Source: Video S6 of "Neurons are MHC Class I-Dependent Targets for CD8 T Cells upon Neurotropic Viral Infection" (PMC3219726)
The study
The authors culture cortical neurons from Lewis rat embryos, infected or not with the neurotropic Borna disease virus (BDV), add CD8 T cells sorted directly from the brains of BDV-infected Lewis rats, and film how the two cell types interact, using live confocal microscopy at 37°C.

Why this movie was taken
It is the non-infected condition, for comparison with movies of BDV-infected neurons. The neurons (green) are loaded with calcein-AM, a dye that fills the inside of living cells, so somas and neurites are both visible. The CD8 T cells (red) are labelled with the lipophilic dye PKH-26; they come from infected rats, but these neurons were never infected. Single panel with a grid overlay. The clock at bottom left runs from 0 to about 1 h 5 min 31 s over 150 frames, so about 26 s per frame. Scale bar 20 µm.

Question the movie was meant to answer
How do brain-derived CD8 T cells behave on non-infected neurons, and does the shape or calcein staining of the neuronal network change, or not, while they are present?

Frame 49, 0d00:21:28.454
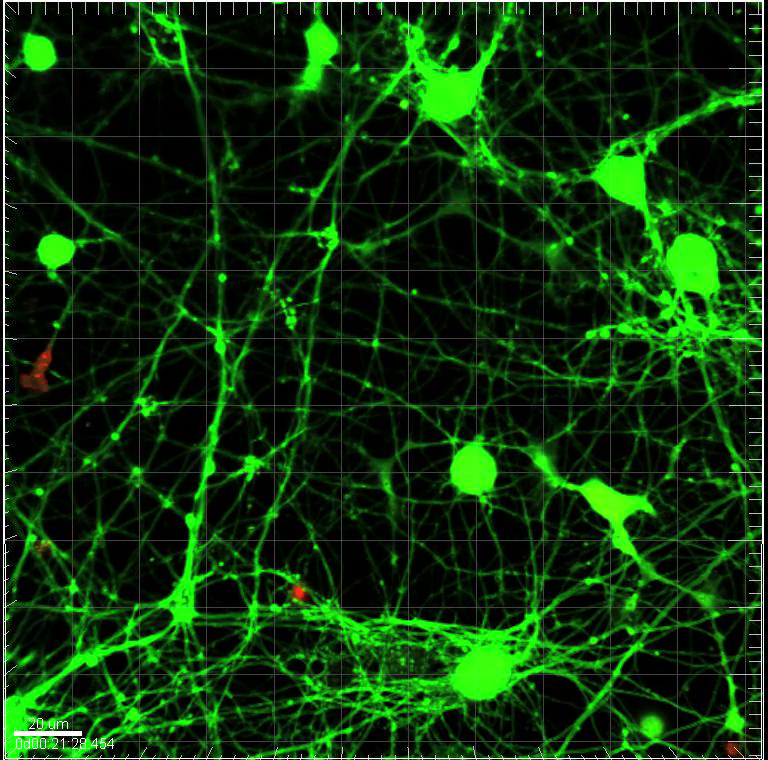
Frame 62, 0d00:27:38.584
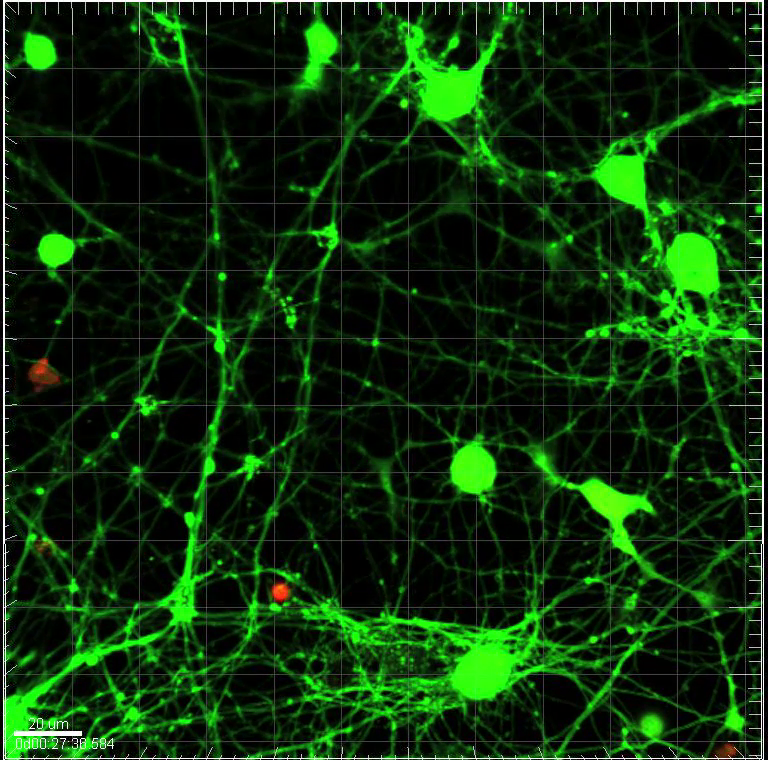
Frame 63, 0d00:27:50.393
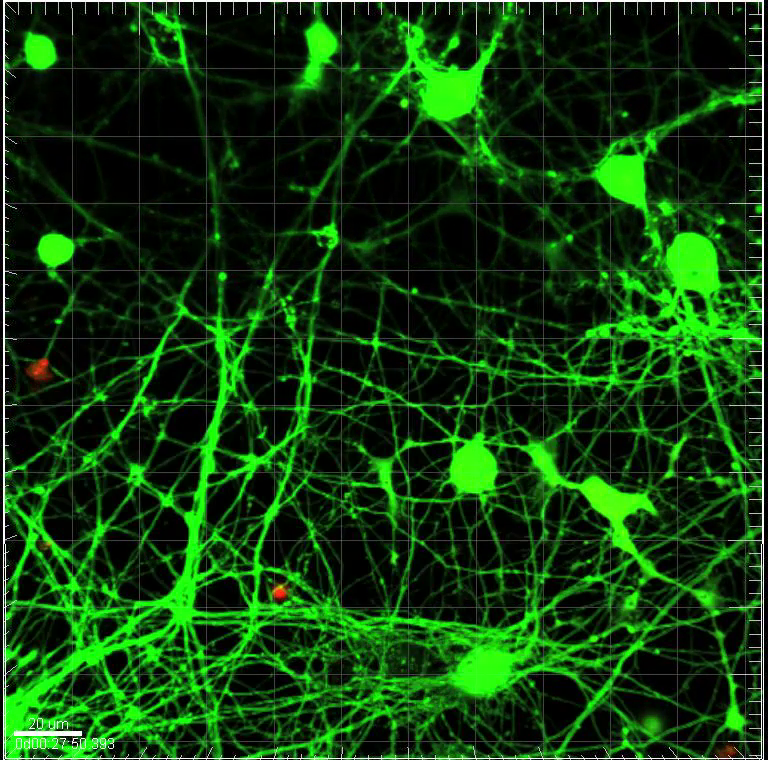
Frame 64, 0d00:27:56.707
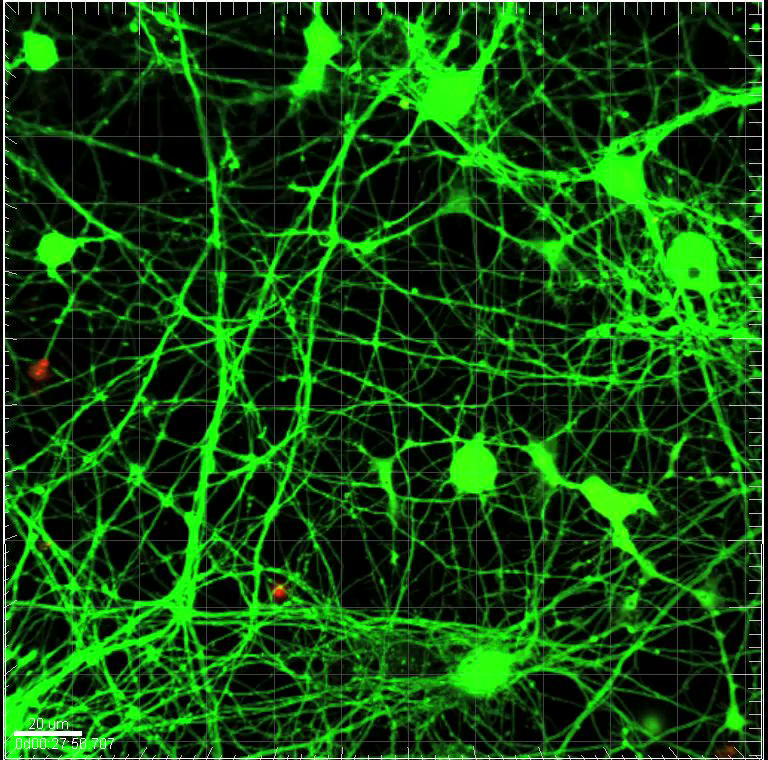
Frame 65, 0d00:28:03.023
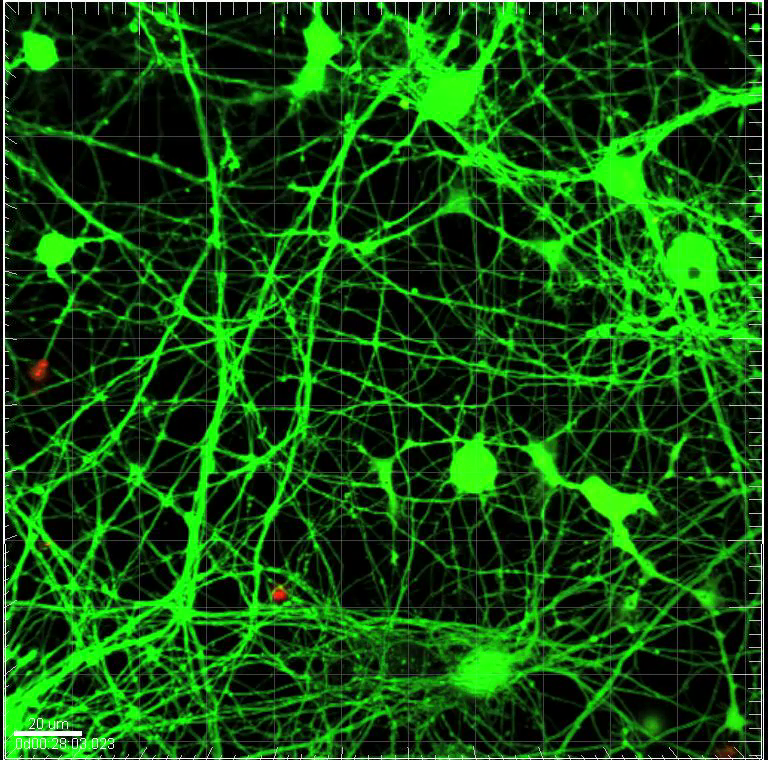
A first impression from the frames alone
A T cell pulls a thin calcein-filled strand from a non-infected neuron, and the strand later disappears beyond a surviving stub. Seen: the neurite junction held by the T cell's rear turns into a bead, and a thin strand lengthens between them as the T cell moves away (about frames 43-52). The strand is continuous at frame 65, thinner by 84, nearly invisible by 95 and absent by 122. It stays absent at 148-150, when the nearby mat is sharp again, while the stub and soma keep calcein. Inference: the T cell's adhesion and pulling may mechanically remove or rupture a fine neurite without viral antigen, a local effect distinct from cytotoxic killing. Slipping of the grip with normal retraction, a membrane tether too thin to detect, and a local lytic hit remain possible. This is one event.

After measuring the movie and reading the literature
T cell draws a temporary strand from neuron
In one event, a T cell moving over healthy neurons bunched up fine branches and, as it left, a new thread about 13 micrometres long stretched from a branch tip; most of the thread then faded over about 20 to 30 minutes while the original branch tip stayed in place.

This is one strand, made by one of two T cells followed in this movie, and not seen in the five other movies opened, which test it poorly. Its cause could not be tested: there is no z-stack, membrane marker, adhesion block or T cell-free control.

What is seen is clear, and its start changes its meaning. Before the red T cell arrives, the left-hand neuron already has a short neurite ending in a bright bulb at (54,322), drift-corrected. In frames 19-27 the T cell wraps over this neurite and its neighbours, and until frame 43 they are gathered in a bright knot at its rear. At frame 44 the knot collapses, a bulb reappears at (56,322), and a thin green strand lengthens toward the departing cell, which stops near a crossing neurite about 13 µm away.

Strand contrast was near zero before contact and 119 at frame 65. Because frames 63-65 are a refocus, I compared two sharp periods, frames 66-68 and 146-148. The distal strand fell from 59 to zero. Among 15,520 similarly bright neurite pixels elsewhere, the median kept 97%, and no other segment of comparable length was lost.

Some measurements go against a simple loss. A proximal remnant with a dot survives and brightens about twofold after frame 122, more than controls do, which could be regrowth or depth. The crossing neurite beside the cell also halves between frames 65 and 148, to its pre-contact level. So 'absent' applies only to the distal part.

The first reader suggested that pulling may remove or rupture a fine neurite. Pulling is a good inference from timing and speed, about 3 µm/min. The bulb's slight shift is weak support, since it was not checked against a local landmark. Removal is not supported: the strand was not visible before contact, and the bulb ends within about 1 µm of its start. The simplest account is a temporary tether or stretched process drawn from an existing tip and later mostly lost or withdrawn. The bulb is hidden in frames 26-43, so its identity rests on position; stretching of another gathered neurite, or outgrowth with retraction, remains possible.

The passages read in the source do not report it. The S6 legend says no changes from scanning were noted, and Fig 4's whole-field measure would not register one strand; its conclusion about network integrity stands. The nearest paper opened, PMC9960285, shows CD8 T cells pausing on dendrites without a drawn strand in the passages read. Leukocyte tethers and neurites moved by force are known kinds of event (abstracts), so this is a modest single case.

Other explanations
1. Active outgrowth of the neurite tip along or behind the T cell, then partial retraction (12%). For: a persistent, later brighter remnant with a dot. Against: speed, and onset exactly when the knot collapses.

2. Another of the gathered neurites stretched and re-routed, not a strand from the bulb's own neurite (10%). The bulb is hidden in frames 26-43, so its identity rests on position.

3. Pre-existing neurite severed or lytically hit (8%). Against: no strand there in frames 1-17; bulb, soma and neighbours keep calcein; gradual fading. Not tested with perforin inhibition.

4. Focus, depth or display effect (4%). For: focus drifts, and the crossing neurite beside the cell also halves. Against: the distal strand goes to zero while the field keeps a median 97%. A strand too thin or at another height is not excluded.

5. T cell projection (TCEP) carrying calcein (1%). TCEPs in S4 and S5 are plainly red.

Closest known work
PMC9960285 (opened, keyword passages) is the nearest opened paper: live imaging of effector CD8 T cells on mouse cortical neurons. Same: T cells contact, pause on and move along dendrites without infection. Differs: those passages report no drawn strand or displaced neurite. What is left as new: a visible gathering of neurites and one temporary calcein strand.

PMC8230032 (not opened; abstract): neutrophil microvilli extend into tethers about 20 µm long. Same: adhesion plus movement gives a long thin tether. Differs: the leukocyte supplies the tether and flow supplies the force.

PMC7555211 (not opened; abstract): neurite outgrowth directed by magnetic-particle forces. Differs: artificial force.

PMC4532915 (not opened; listing): tension-driven axon assembly, citing Bray 1984 on axon growth under applied tension. Differs: no T cell.

PMC3219726 (source, opened): states no change.

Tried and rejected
The first field-wide log-ridge screen reported no losses between the sharp periods but also missed the strand, failing its positive control; it was replaced by the linear, intensity-matched screen, which recovers the strand and nothing else. Raw brightness change was not used because focus drifts down to frame 62 and is reset at 63-65. 'Pre-existing neurite removed' was rejected because no such strand is visible in frames 1-17. A red T cell projection was rejected by colour. Nine searches gave no direct match. Not run: checking the bulb's 3 px shift against a nearby fixed landmark.

